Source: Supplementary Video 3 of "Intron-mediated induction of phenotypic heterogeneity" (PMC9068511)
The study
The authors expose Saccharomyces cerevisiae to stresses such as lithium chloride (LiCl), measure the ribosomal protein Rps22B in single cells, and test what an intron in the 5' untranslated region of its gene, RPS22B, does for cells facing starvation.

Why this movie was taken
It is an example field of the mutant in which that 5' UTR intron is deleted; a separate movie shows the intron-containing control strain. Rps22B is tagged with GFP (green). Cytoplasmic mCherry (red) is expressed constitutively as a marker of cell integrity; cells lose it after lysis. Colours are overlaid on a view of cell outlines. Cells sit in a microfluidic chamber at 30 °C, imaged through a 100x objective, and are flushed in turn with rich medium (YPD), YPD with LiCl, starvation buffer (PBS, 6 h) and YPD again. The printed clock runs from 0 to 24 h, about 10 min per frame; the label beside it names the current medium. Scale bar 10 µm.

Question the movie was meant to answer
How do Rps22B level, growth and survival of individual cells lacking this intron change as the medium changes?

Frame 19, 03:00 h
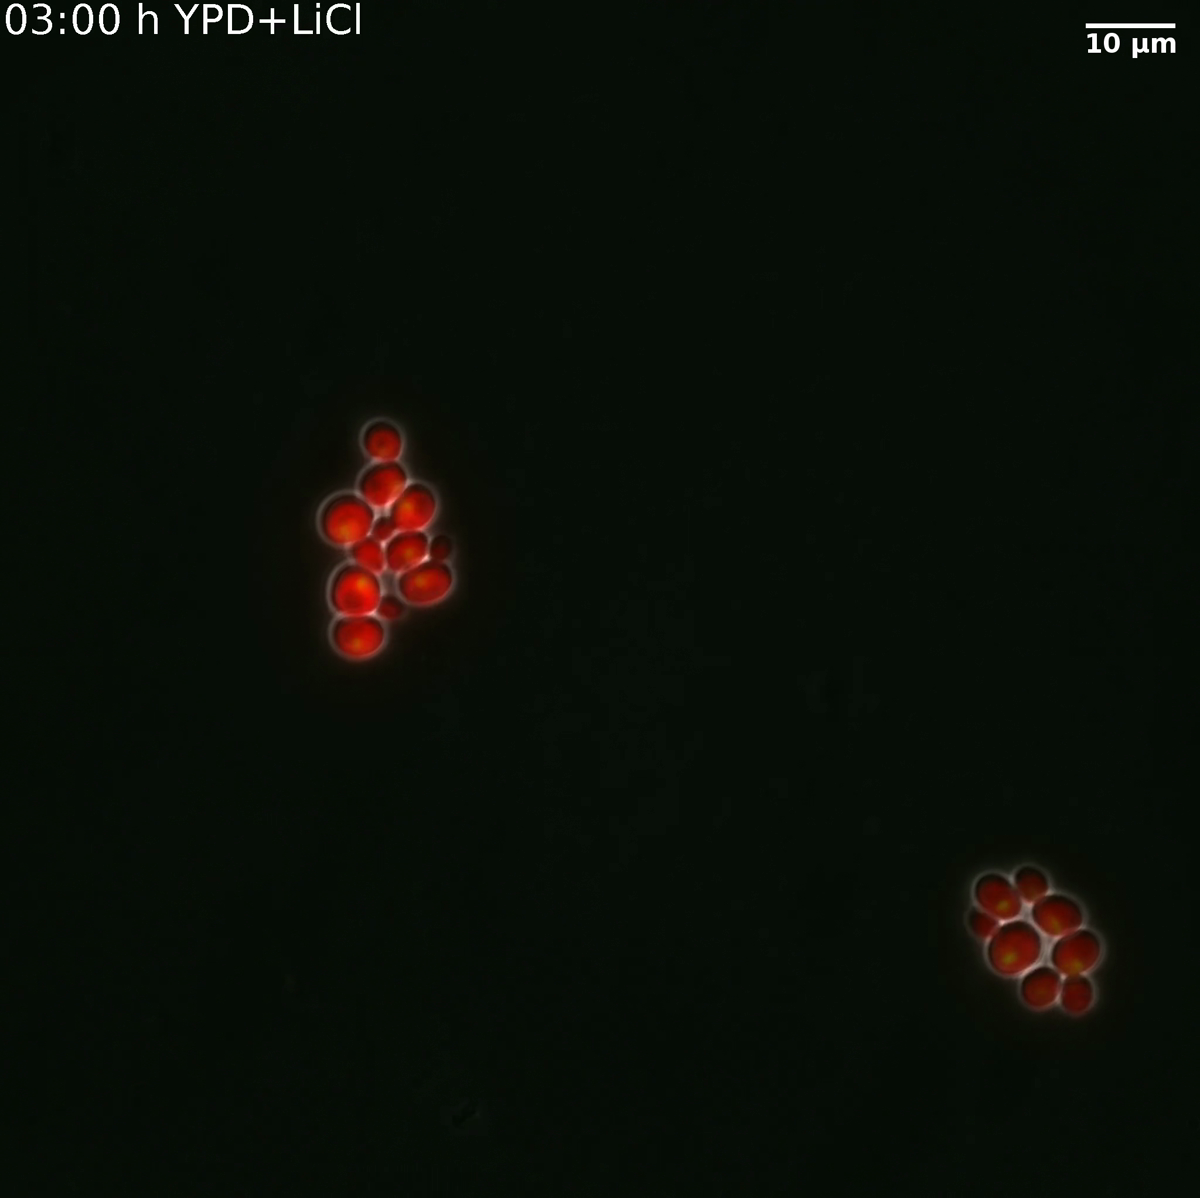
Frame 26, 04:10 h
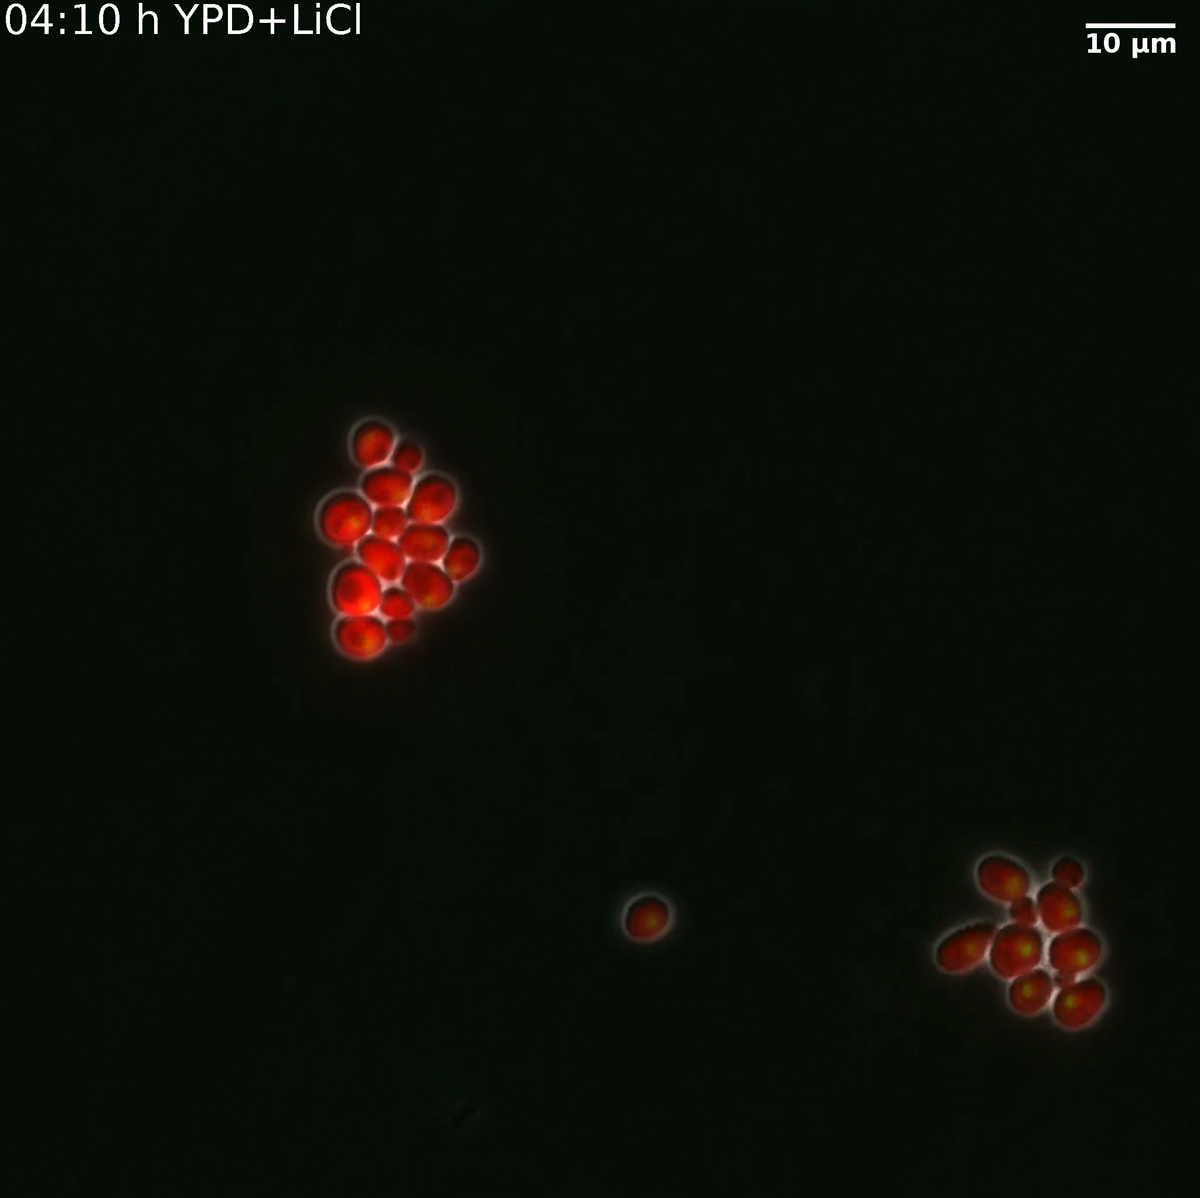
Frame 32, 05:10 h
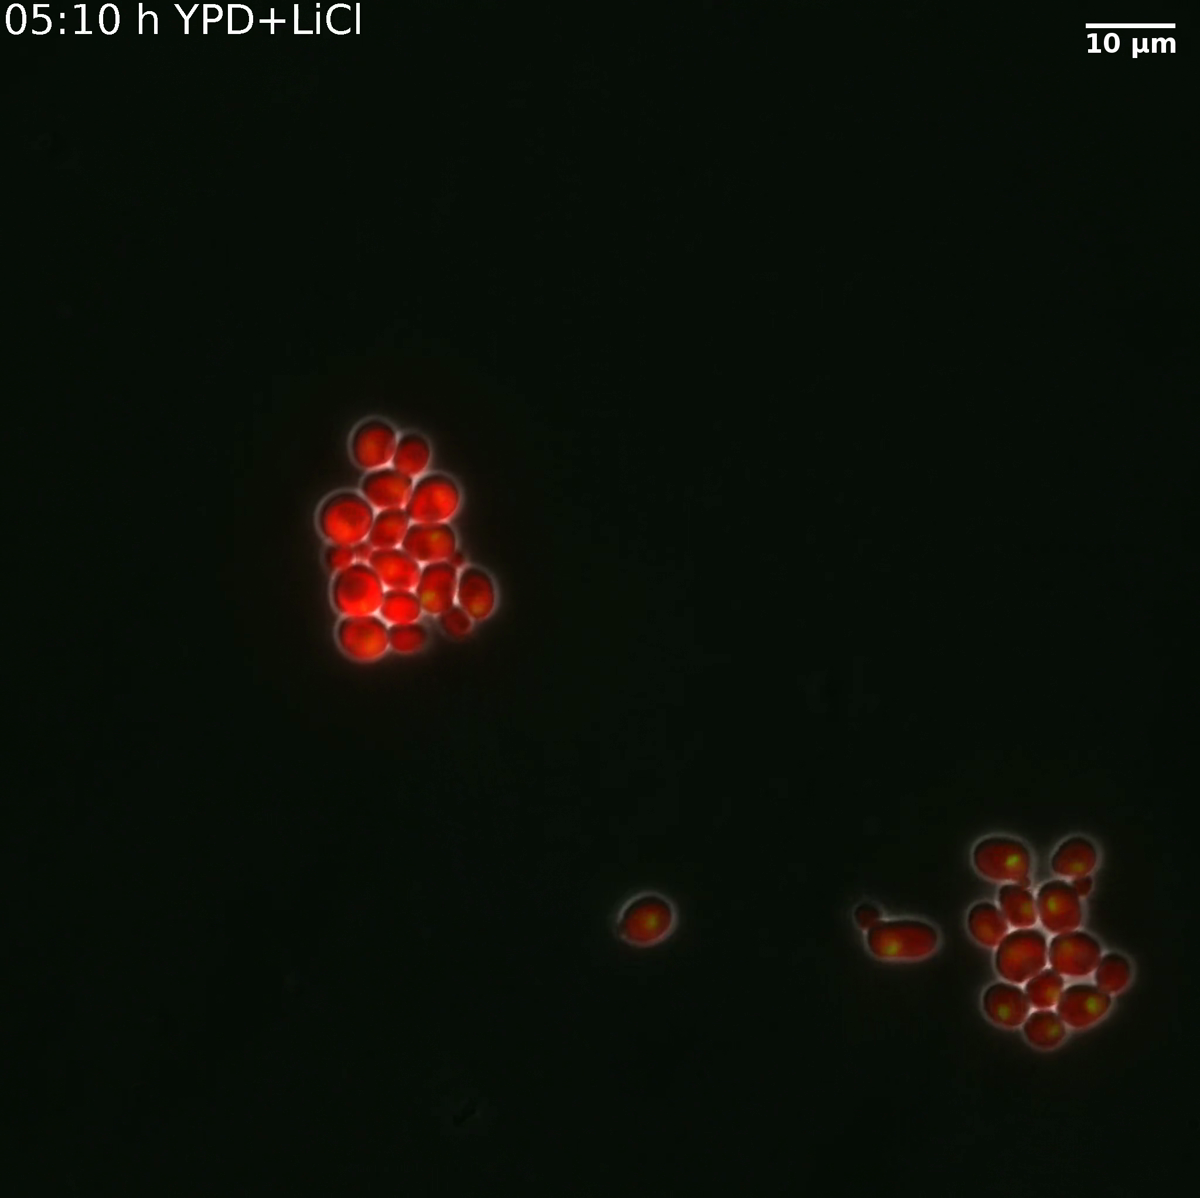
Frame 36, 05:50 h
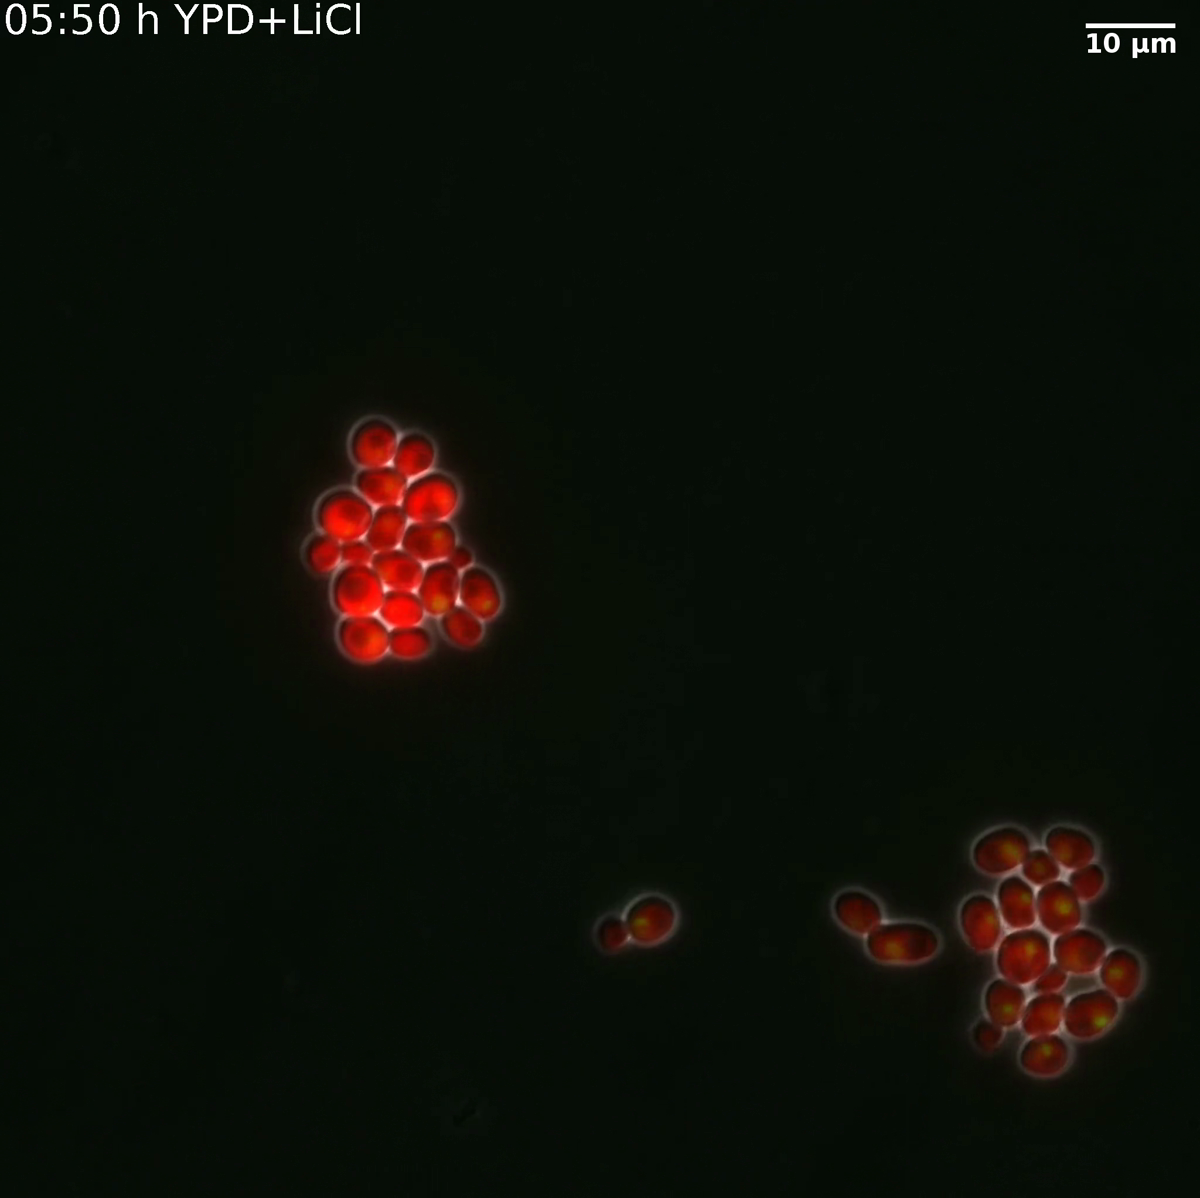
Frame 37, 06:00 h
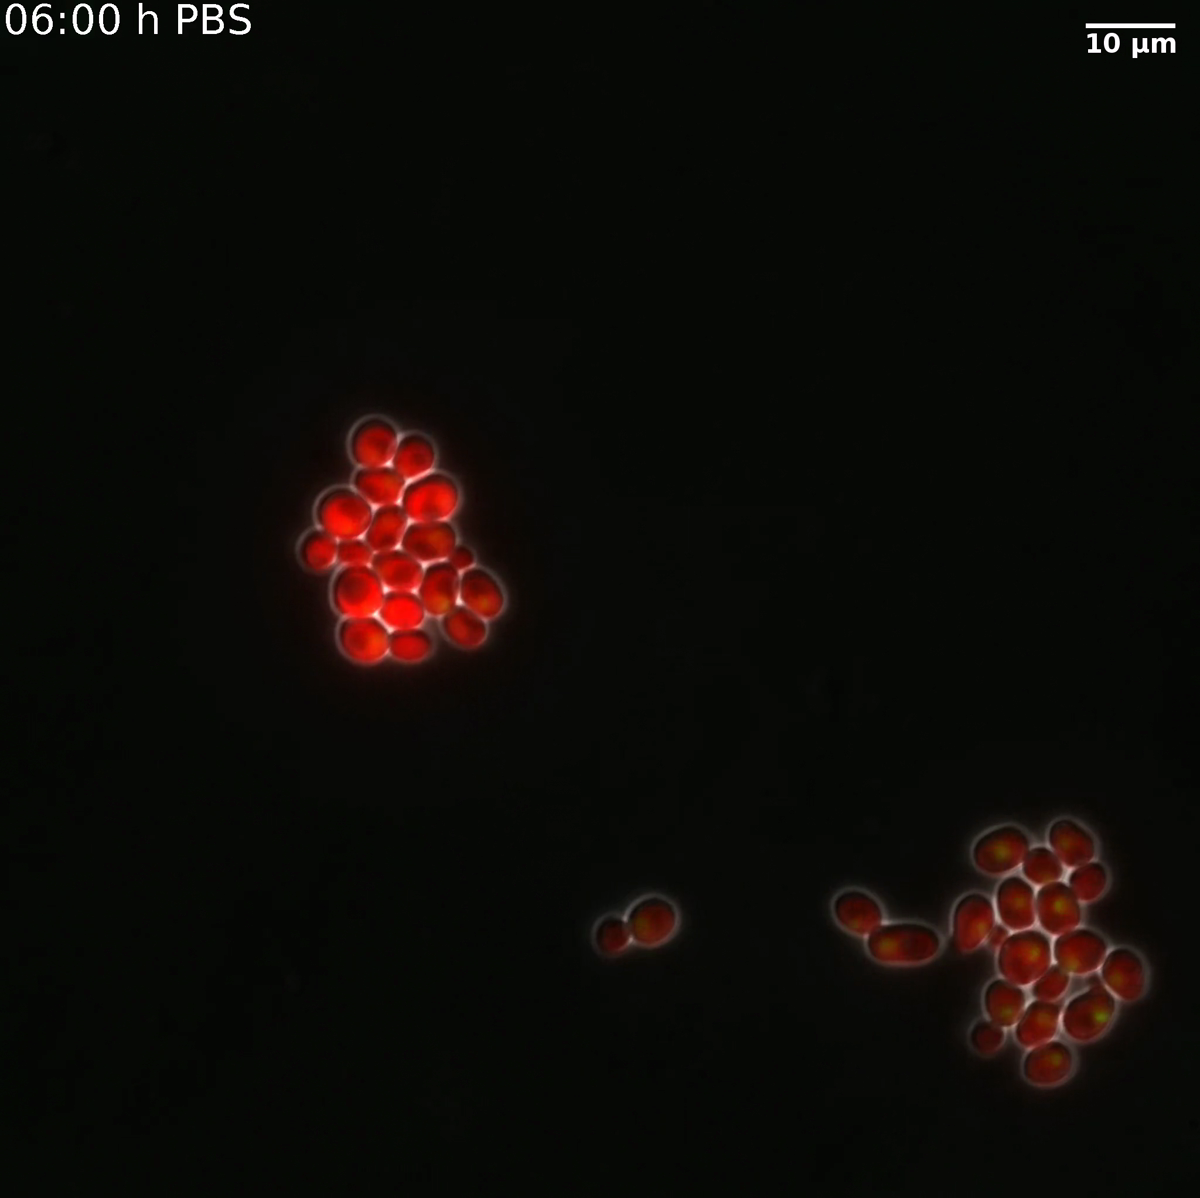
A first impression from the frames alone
The family that kept its membranes intact never regrew, while the family that mostly died produced all regrowth. Seen: in LiCl the upper group goes from 12 to 18 bodies and the lower family from 8 to 20. After PBS the upper group loses mCherry in only about five of 18 bodies but never buds in 12 h of YPD. Most of the lower family empties, yet two of its cells restart. So growth in LiCl, membrane integrity and return to division come apart between families of one genotype in one chamber. Established: growth rate before starvation affects yeast survival and lag. Inference: a heritable physiological state could set both LiCl growth and outcome, with slow cells entering a deep, perhaps irreversible arrest and fast cells splitting into early death or restart. It also means an mCherry survival score would rank the two families opposite to a regrowth score. With two families, chamber position or chance is a full alternative.

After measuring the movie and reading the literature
Two yeast families fared differently after starvation
In one movie, a yeast family that grew slowly under lithium mostly stayed whole after starvation but never divided again (0 of 18), while a faster-growing family mostly burst (13 of 20) and yet supplied both cells that restarted; two restarts in two families are too few to show a real family effect.

First, what is missing: the claim of a family effect needs many families, randomised position and a test of viability. None can be run on two families in one field, so the cause stays open.

The observation itself stands. In lithium the lower family grew about twice as fast as the upper (0.53 against 0.26 doublings per hour; 0.64 against 0.55 already in rich medium). After starvation and refeeding, 5 of 18 upper and 13 of about 20 lower bodies lost mCherry. No upper cell budded in 12 h and the upper footprint shrank, while the same measure found lower regrowth. Two lower cells restarted. The isolated cell probably left the lower cluster.

The regrowth contrast is weak: 0 of 18 against 2 of 20, p=0.49; among intact cells 0 of 13 against 2 of 7, p=0.11. Five intact lower cells also stayed undivided. The lysis contrast, p=0.028, counts sisters as independent.

Rps22B is a natural suspect. In lithium the bright GFP signal fell in the upper family and held in the lower, and the paper says Rps22B-high cells grow faster, lyse more after long starvation and bud more after short starvation. But within each family GFP did not predict lysis, one restarting cell was below its family median, and a control family grew fast and lysed after its GFP fell. The paper reports partial loss of this coupling in the mutant.

The control movie is mixed. Two of five families fit the pattern, one fits in part, and two stayed mostly whole and regrew. Those counts are by eye and some families meet the edge. One genotype is assumed: mCherry differed 1.7-fold at frame 1, and one control family nearly lacks it.

Extended Data Fig. 7a shows this same field without comment on families. The authors say mCherry reports lysis, score death by it, and also give colony counts. That intact cells need not divide is visible here in both families, and is known: metabolically active yeast unable to rebud. Heritable microcolony growth that predicts stress survival and lineages sharing an arrest-or-recover fate are also in print; in the latter, slow growers recover, opposite to here. In five literature searches I found no lithium-then-starvation case scored by family.

Committed view: a real contrast between two families, of a known kind, cause undecided. The decisive test is lithium growth per family against lysis and rebudding, scored separately, over many families in both strains.

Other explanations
1. Heritable family state setting both LiCl growth and fate, about 25%. For: coherent difference from frame 1, larger in LiCl; control F5 and F4 agree; such inheritance is known. Against: two families, two restarts; F3 and the mCherry-poor control family stay whole and regrow; F2 only half fits.
2. Hidden genetic or mCherry-copy difference, about 12%. For: mCherry 1.7-fold apart at frame 1; a nearly mCherry-free family in Video 4; one genotype is assumed, not shown. Against: the paper describes a single HO-locus insertion; mCherry also varies with size and growth.
3. Chamber position or flow, about 13%. For: fully confounded with family here. Against: touching families in Video 4 have unlike fates. Not excluded.
4. Phototoxicity, bleaching or display: cannot by itself draw buds or footprint growth, but may explain part of the mCherry fall in intact cells, so that fall does not prove arrest. Light damage could also contribute to non-division; untested.
5. Cells lost by flow: happens in Video 4 F3 (frames 28-36); not seen in the upper group.

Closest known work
Nearest, opened: PMC9068511 (source): same field and a growth/lysis/budding trade-off, by Rps22B level in pooled cells rather than by family.
PMC3348152 (opened): yeast microcolony growth rates are heritable over several generations and slow growth predicts survival of heat. Differs: heat, not LiCl then starvation.
PMC13622002 (preprint, opened): arrestors and recoverers; slow switching gives lineages a shared fate. Differs: recoverers are the SLOWER growers, opposite to here; glucose removal. It cites Bagamery 2020, which I could not open.
PMC6177259 (opened): metabolically active yeast unable to rebud after refeeding. Differs: 7-day stationary phase, mitochondrial marker.
PMC12642563 and PMC11773413: abstracts only; heritable arresters/recoverers in yeast, rare restarters in E. coli.
Left as new: only the opposite ranking of two families after LiCl and PBS, n=2.

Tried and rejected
GFP at PBS onset as a predictor of lysis within families: none found; small n and display data limit power, and I had no positive control for this test. mCherry decay as a mark of arrest peculiar to the upper family: ranges overlap. Family growth in Video 4 as a quantitative test: F3 loses cells, F4 and F2 meet edges or neighbours, the mCherry-poor family cannot be measured in red. Fixed-point traces in the lower family were not used where points missed cells or growing cells moved in. My first draft said the pattern failed outright in Video 4; recounting shows it is mixed, and I corrected that.

